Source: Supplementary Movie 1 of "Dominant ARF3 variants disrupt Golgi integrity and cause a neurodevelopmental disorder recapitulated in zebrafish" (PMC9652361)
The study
The authors examine missense variants of ARF3, a small GTPase that works at the Golgi, found in patients with a neurodevelopmental disorder. They express normal and variant ARF3 in COS-1 cells and in zebrafish embryos and compare the two.

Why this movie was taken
To follow the trans-Golgi in living cells. COS-1 cells were co-transfected with mCherry-tagged ARF3 (magenta) and EGFP-GalT, a trans-Golgi marker (green); strong overlap of the two looks white. Left panel, labelled WT: normal ARF3. Right panel, labelled K127E: ARF3 with lysine 127 changed to glutamate, a patient variant. Both were filmed in parallel by confocal microscopy (20x objective) at 37 °C, starting about 4 h after transfection, one acquisition every 15 min for about 2 h. The figure made from this experiment uses maximum intensity projections. The printed clock (h:min:s) runs from 00:00:00 to about 02:14:44. Scale bar 20 µm (unit garbled in the movie caption, taken from the matching figure).

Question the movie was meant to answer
How do the distribution and appearance of the trans-Golgi marker compare over time between cells expressing normal ARF3 and cells expressing the K127E form?

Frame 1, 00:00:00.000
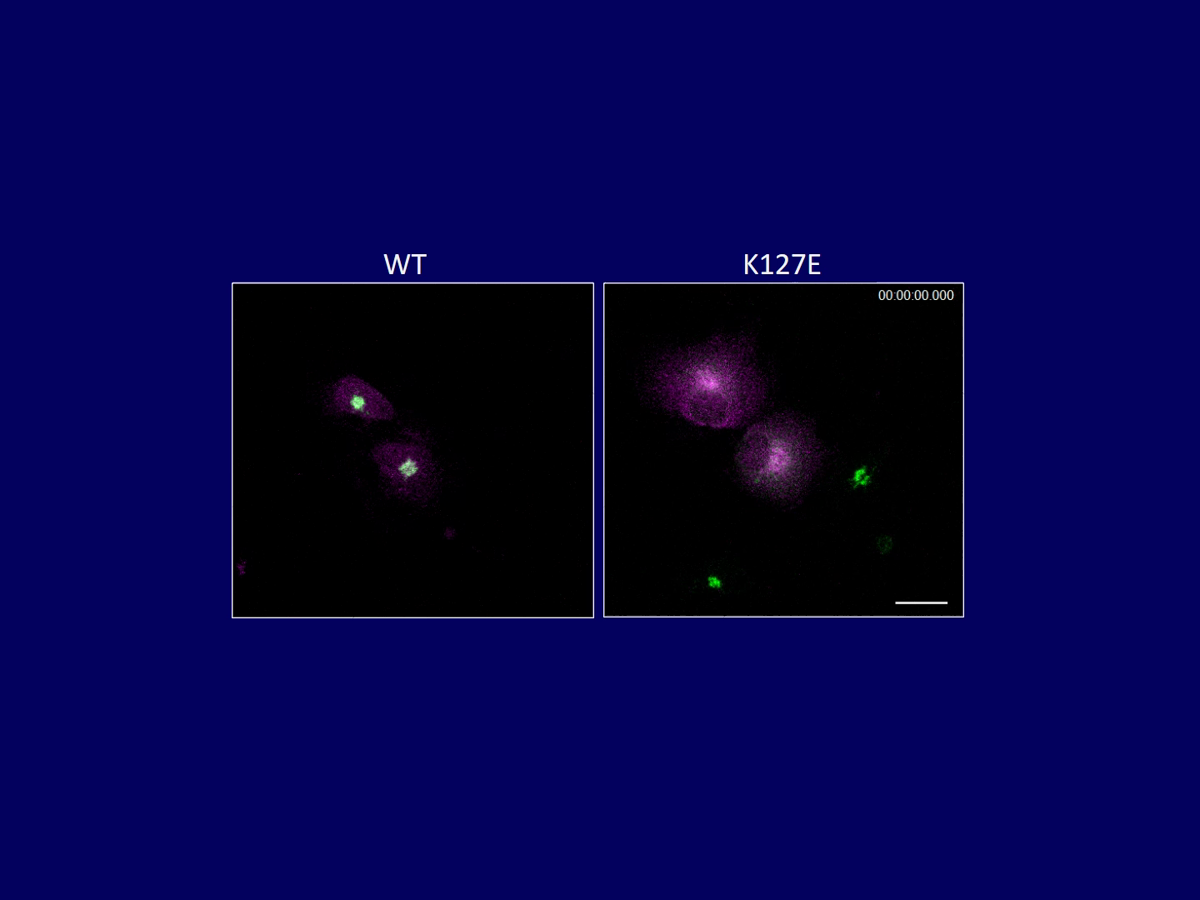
The trans-Golgi in these COS-1 cells is a juxtanuclear ribbon of cisternae, and the enzyme GalT marks it because membrane recycling keeps it there. ARF3 is known to act mainly at the trans-Golgi network (PMC12350278), cycling between a GDP-bound, largely cytosolic form and a GTP-bound form that inserts into membranes and recruits coats. Lysine 127 lies in the NKxD motif that holds the guanine base, so glutamate there probably loosens nucleotide binding; that could favour the GTP-bound state or leave a protein that jams its own exchange factors. The experiment asks whether the Golgi tolerates this.

About 4 h after transfection, both wild-type cells keep a compact Golgi, where GalT and ARF3 overlap above a faint cytosolic ARF3 pool. Both K127E cells already differ. They contain more total GalT than the wild-type cells, roughly 2.5 to 3 times, but spread it as a haze that thickens beside the nucleus, exactly where ARF3 is densest, with a faint GalT rim around each nucleus. The rim suggests some GalT lies in the ER and nuclear envelope. Neighbours with GalT but no detectable ARF3 have compact Golgi, which argues against a culture or imaging fault. The K127E cells also show more ARF3, so dose may contribute, and this frame cannot tell whether their Golgi dispersed or GalT never gathered.

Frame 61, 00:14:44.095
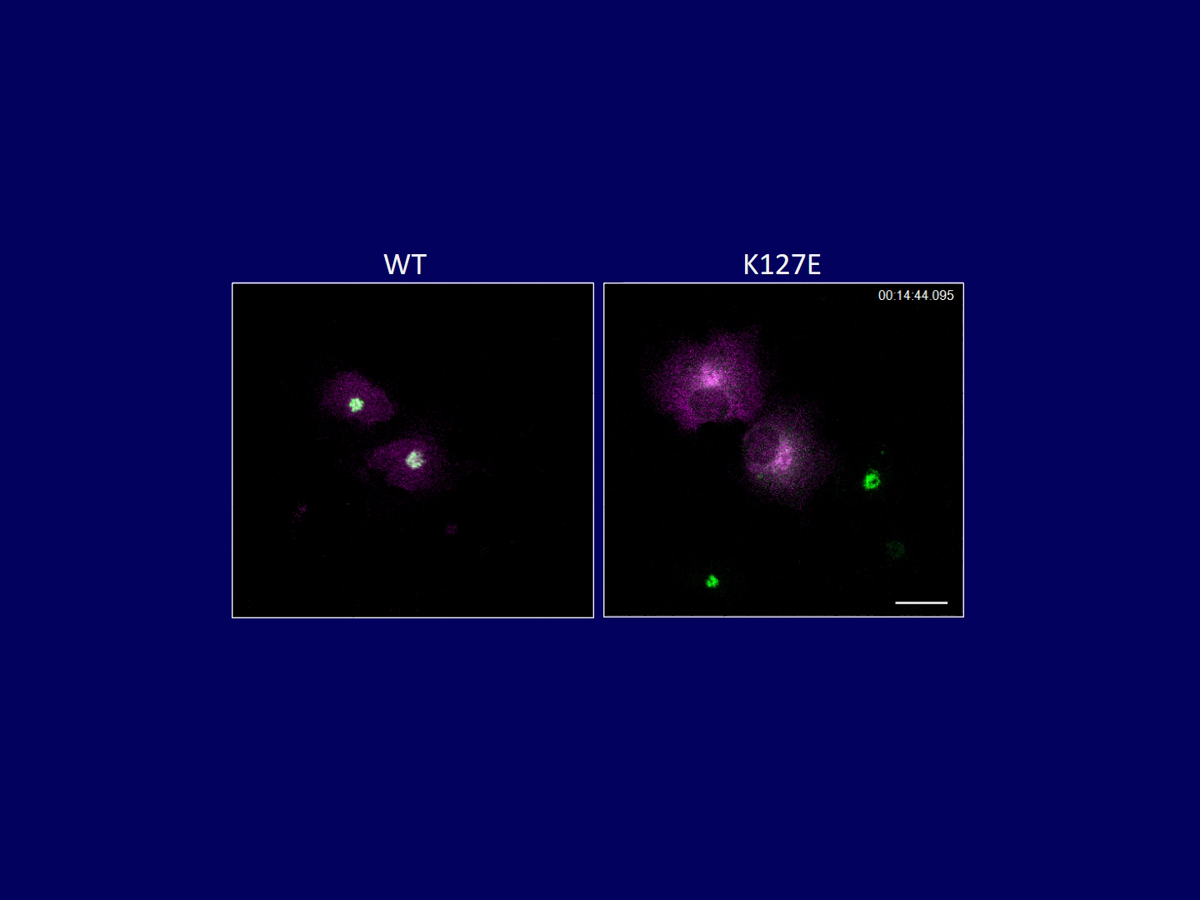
In the K127E cells, GalT stays spread out rather than recovering a ribbon, so whatever set this state up was largely complete before filming. In both cells it forms a broad haze that peaks beside the nucleus, where ARF3-K127E also peaks and now looks slightly more textured. The two proteins therefore still share a region, probably loosely packed membranes near the centrosome, but the brightest part of that region holds only about a quarter of each cell's GalT; in the wild-type cells an equal area holds about four fifths. ARF3 that binds membranes without releasing, or that blocks its exchange factors, could disturb the recycling that retains GalT, but this is a guess.

Both K127E cells are still reshaping their margins, the upper one has drawn its edge in beside the nucleus, and their ARF3 signal is rising, so they do not look like dying cells. The wild-type cells also change outline while their Golgi remains compact and rich in both proteins. In a GalT-only neighbour, the Golgi rearranges from an irregular cluster into a small ring without dispersing, which shows that ordinary ribbon remodelling preserves GalT retention.

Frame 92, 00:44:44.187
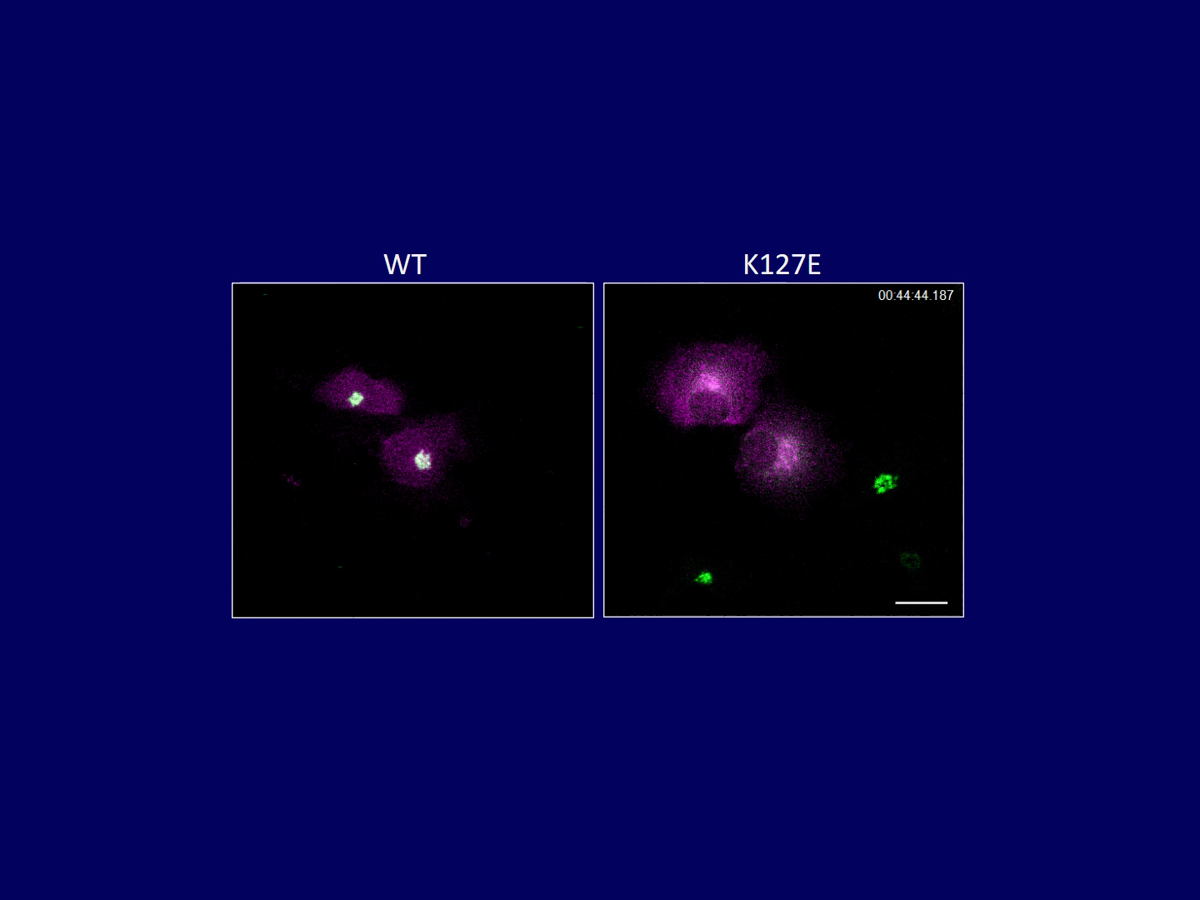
The K127E cells keep making ARF3, yet their GalT still fails to gather. ARF3 rises by about 15 to 20% in both variant cells over this half hour, while GalT holds nearly level in amount and stays in the same broad juxtanuclear haze. A thin GalT rim outlines the nuclei, most clearly in the lower cell, where ARF3 shows no matching rim, so thicker cytoplasm alone does not explain it. Some GalT is therefore probably in the nuclear envelope and ER. In other cells, blocking ARF activation with brefeldin A sends this enzyme to the ER (PMC5879097), so a variant that interferes with normal ARF activation could do the same, though nothing here reports nucleotide state. The juxtanuclear ARF3 of both cells keeps its place, with only small changes in texture.

Both wild-type cells reshape substantially, the lower one spreading and pushing out a broad margin, and ARF3 strengthens in their cytosol and on their Golgi, probably from new synthesis. Their Golgi stays compact and rich in both proteins. In the GalT-only neighbour, the ring opens into a wider, clumpy cluster while keeping its GalT, so a looser ribbon alone does not produce the K127E haze.

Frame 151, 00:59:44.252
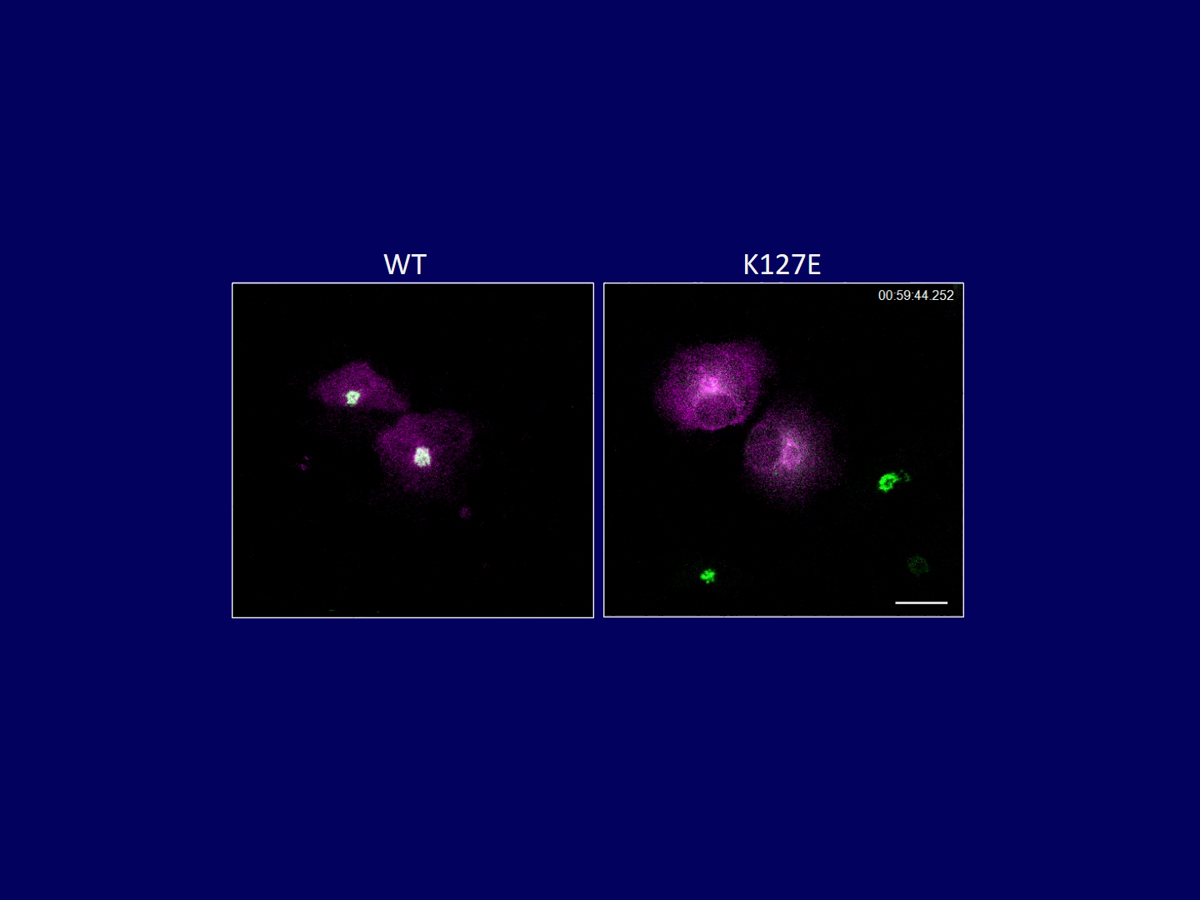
ARF3-K127E keeps accumulating without rebuilding a GalT-rich Golgi. In the lower variant cell, the juxtanuclear ARF3 takes on a small curved, partly ring-like texture while the GalT around it stays broad and hazy. In the upper cell, the ARF3 cap brightens slightly and GalT peaks in the same place, against the nucleus. The variant protein and GalT therefore still share a juxtanuclear membrane region; what is missing is the tight packing of the enzyme. This region could be a loosened trans-Golgi, mixed with recycling endosomes or ER, and a second compartment marker would be needed to tell which. An ARF3 rim shows more clearly around the upper nucleus and GalT has a fainter one there. This could be perinuclear ER or, for ARF3, just a thin layer of cytoplasm.

The wild-type cells spread their margins toward each other, and their Golgi gain ARF3 while GalT and ARF3 remain together. The upper cell's Golgi opens slightly into a small ring. The GalT-only neighbour's Golgi draws into a curved cluster with a fainter extension, again remodelling without losing its GalT.

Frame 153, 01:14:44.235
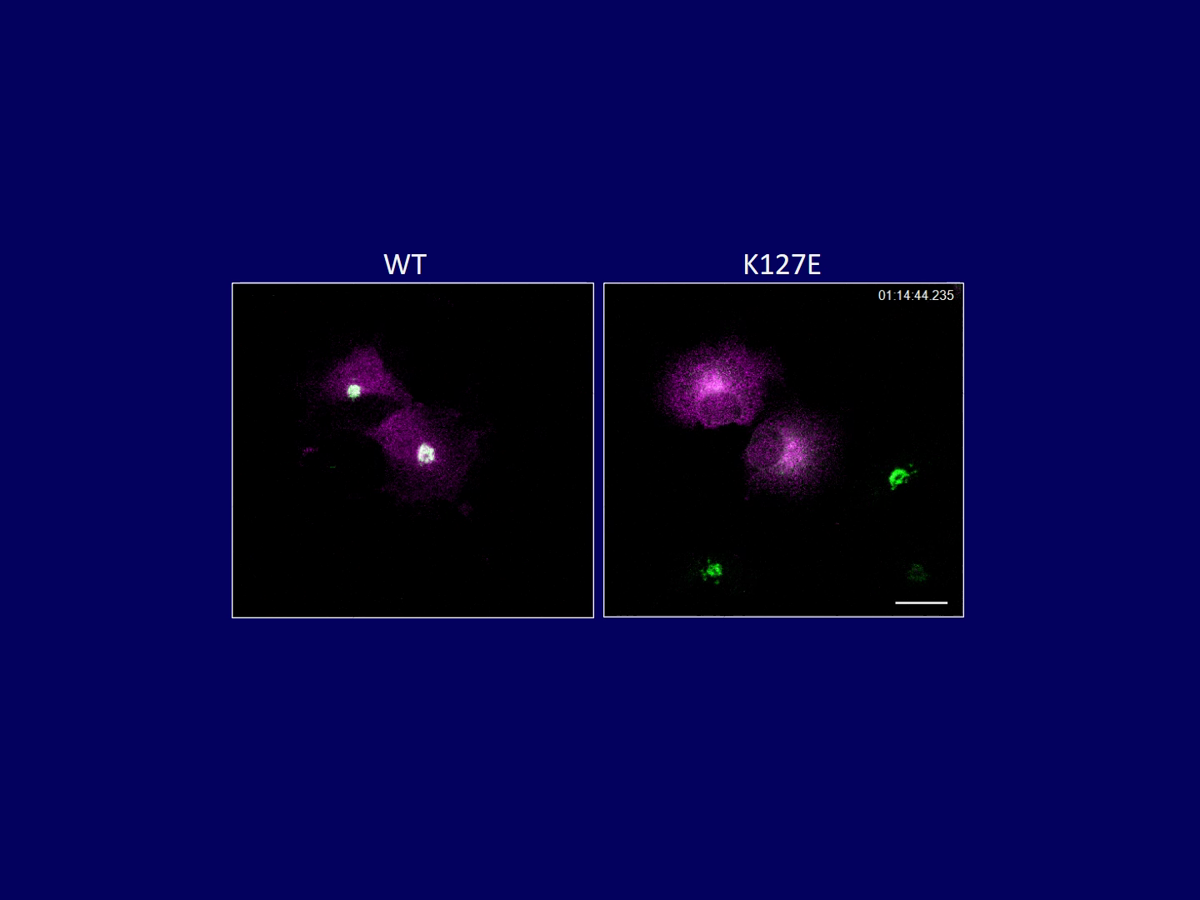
The Golgi ribbon can loosen into pieces without losing its resident enzyme, and the GalT-only neighbours now show this. One neighbour's compact Golgi opens into a looser cluster with small separate elements around it, and the other's curves into a partial ring with satellites, yet GalT stays concentrated in these pieces. Simple unlinking of the ribbon therefore does not account for the K127E state, where most GalT lies in a continuous haze around a soft juxtanuclear peak, with a faint rim around each nucleus. That pattern points to failed GalT retention or delivery, probably with part of the enzyme in the ER.

In both K127E cells the juxtanuclear ARF3 stays in place beside the nucleus and remains clearly brighter than the surrounding cytoplasm, although the lower cell's ring-like texture is less distinct. GalT stays with it. The variant protein thus keeps a lasting association with this region rather than coming and going.

The wild-type cells keep remodelling: the upper cell's Golgi condenses while the lower cell, spreading further, opens its Golgi into a small ring. Both still hold GalT and ARF3 together.

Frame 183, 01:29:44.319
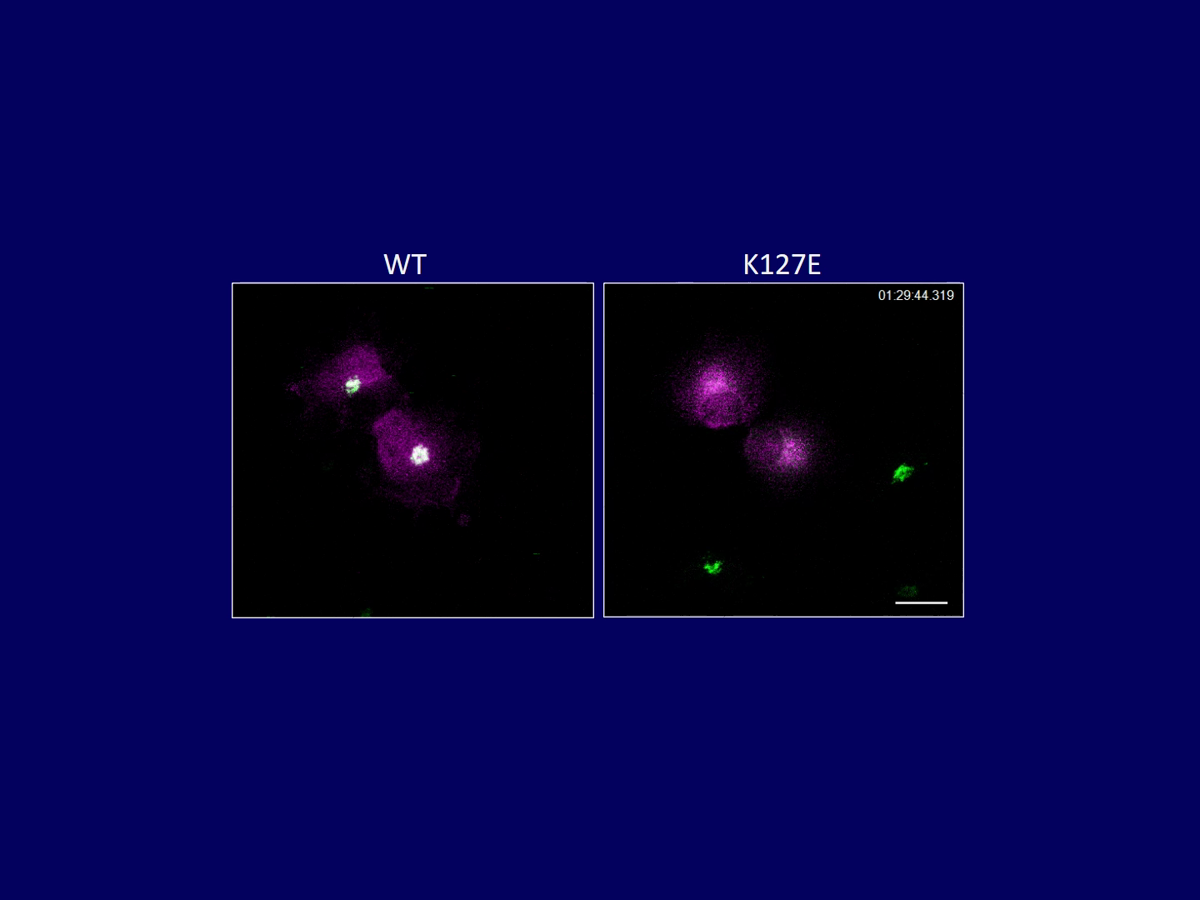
The loosened Golgi pieces in the GalT-only neighbours gather again: one neighbour draws its scattered elements into a small curved cluster, and the other's partial ring closes up with fewer satellites. Their unlinking was therefore reversible, probably because the pieces stayed near the centrosome, where microtubule motors can bring them together to fuse.

Both K127E cells abruptly lose signal without rebuilding a Golgi. In each, ARF3 and GalT fall together by about 40% within one interval, mostly from the thin periphery, and the nuclear outlines blur. The upper cell's edge beside its nucleus stays in place while its outer margin fades gradually. The GalT-only neighbours dim too, by roughly a fifth to a quarter, although their Golgi stay sharp. Equal loss of two different proteins, with dimming in untransformed-looking neighbours, suggests that the sampled depth has shifted relative to this field, so thin basal cytoplasm drops out. Real retraction or rounding may add to it, but the visible shrinkage cannot by itself be read as contraction, stress or protein loss. What remains of GalT still peaks with ARF3 beside each nucleus.

The lower wild-type cell closes its Golgi ring into a denser rosette and the upper cell's Golgi loosens slightly; both keep GalT with ARF3.

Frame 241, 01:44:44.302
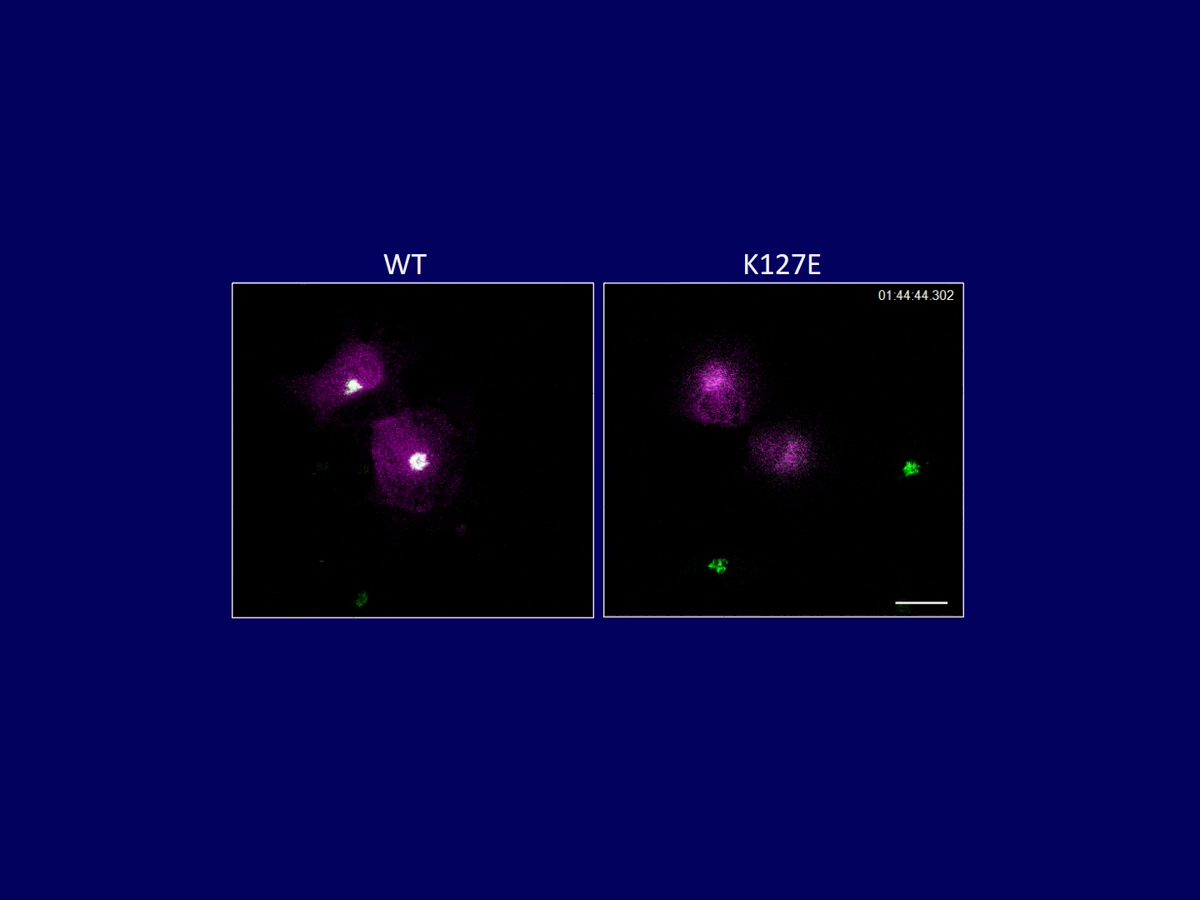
The K127E cells lose more signal, and still no GalT-rich Golgi forms. ARF3 falls by about a fifth in the upper cell and a third in the lower, with a similar fall in GalT, and the faint periphery recedes further. The juxtanuclear peak of both proteins persists in each cell and is dimmer rather than flattened against its surroundings. In the upper cell, ARF3 around the nucleus becomes patchy, with small dark gaps along the nuclear margin. These could be swollen vacuoles excluding ARF3 or folds in thinner cytoplasm; a membrane marker would be needed to tell. One GalT-only neighbour also dims somewhat while the other barely changes, so loss of sampled depth could explain part of the fall, and rounding or retraction of the variant cells could explain why they lose more. Neither cell has blebbed or fragmented, and nothing here reports stress directly.

The lower wild-type cell instead evens its margin into a broad, rounded sheet, and both wild-type Golgi tighten while holding GalT with ARF3. In the GalT-only neighbours, one Golgi rounds up and the other opens into a few lobes, again keeping GalT.

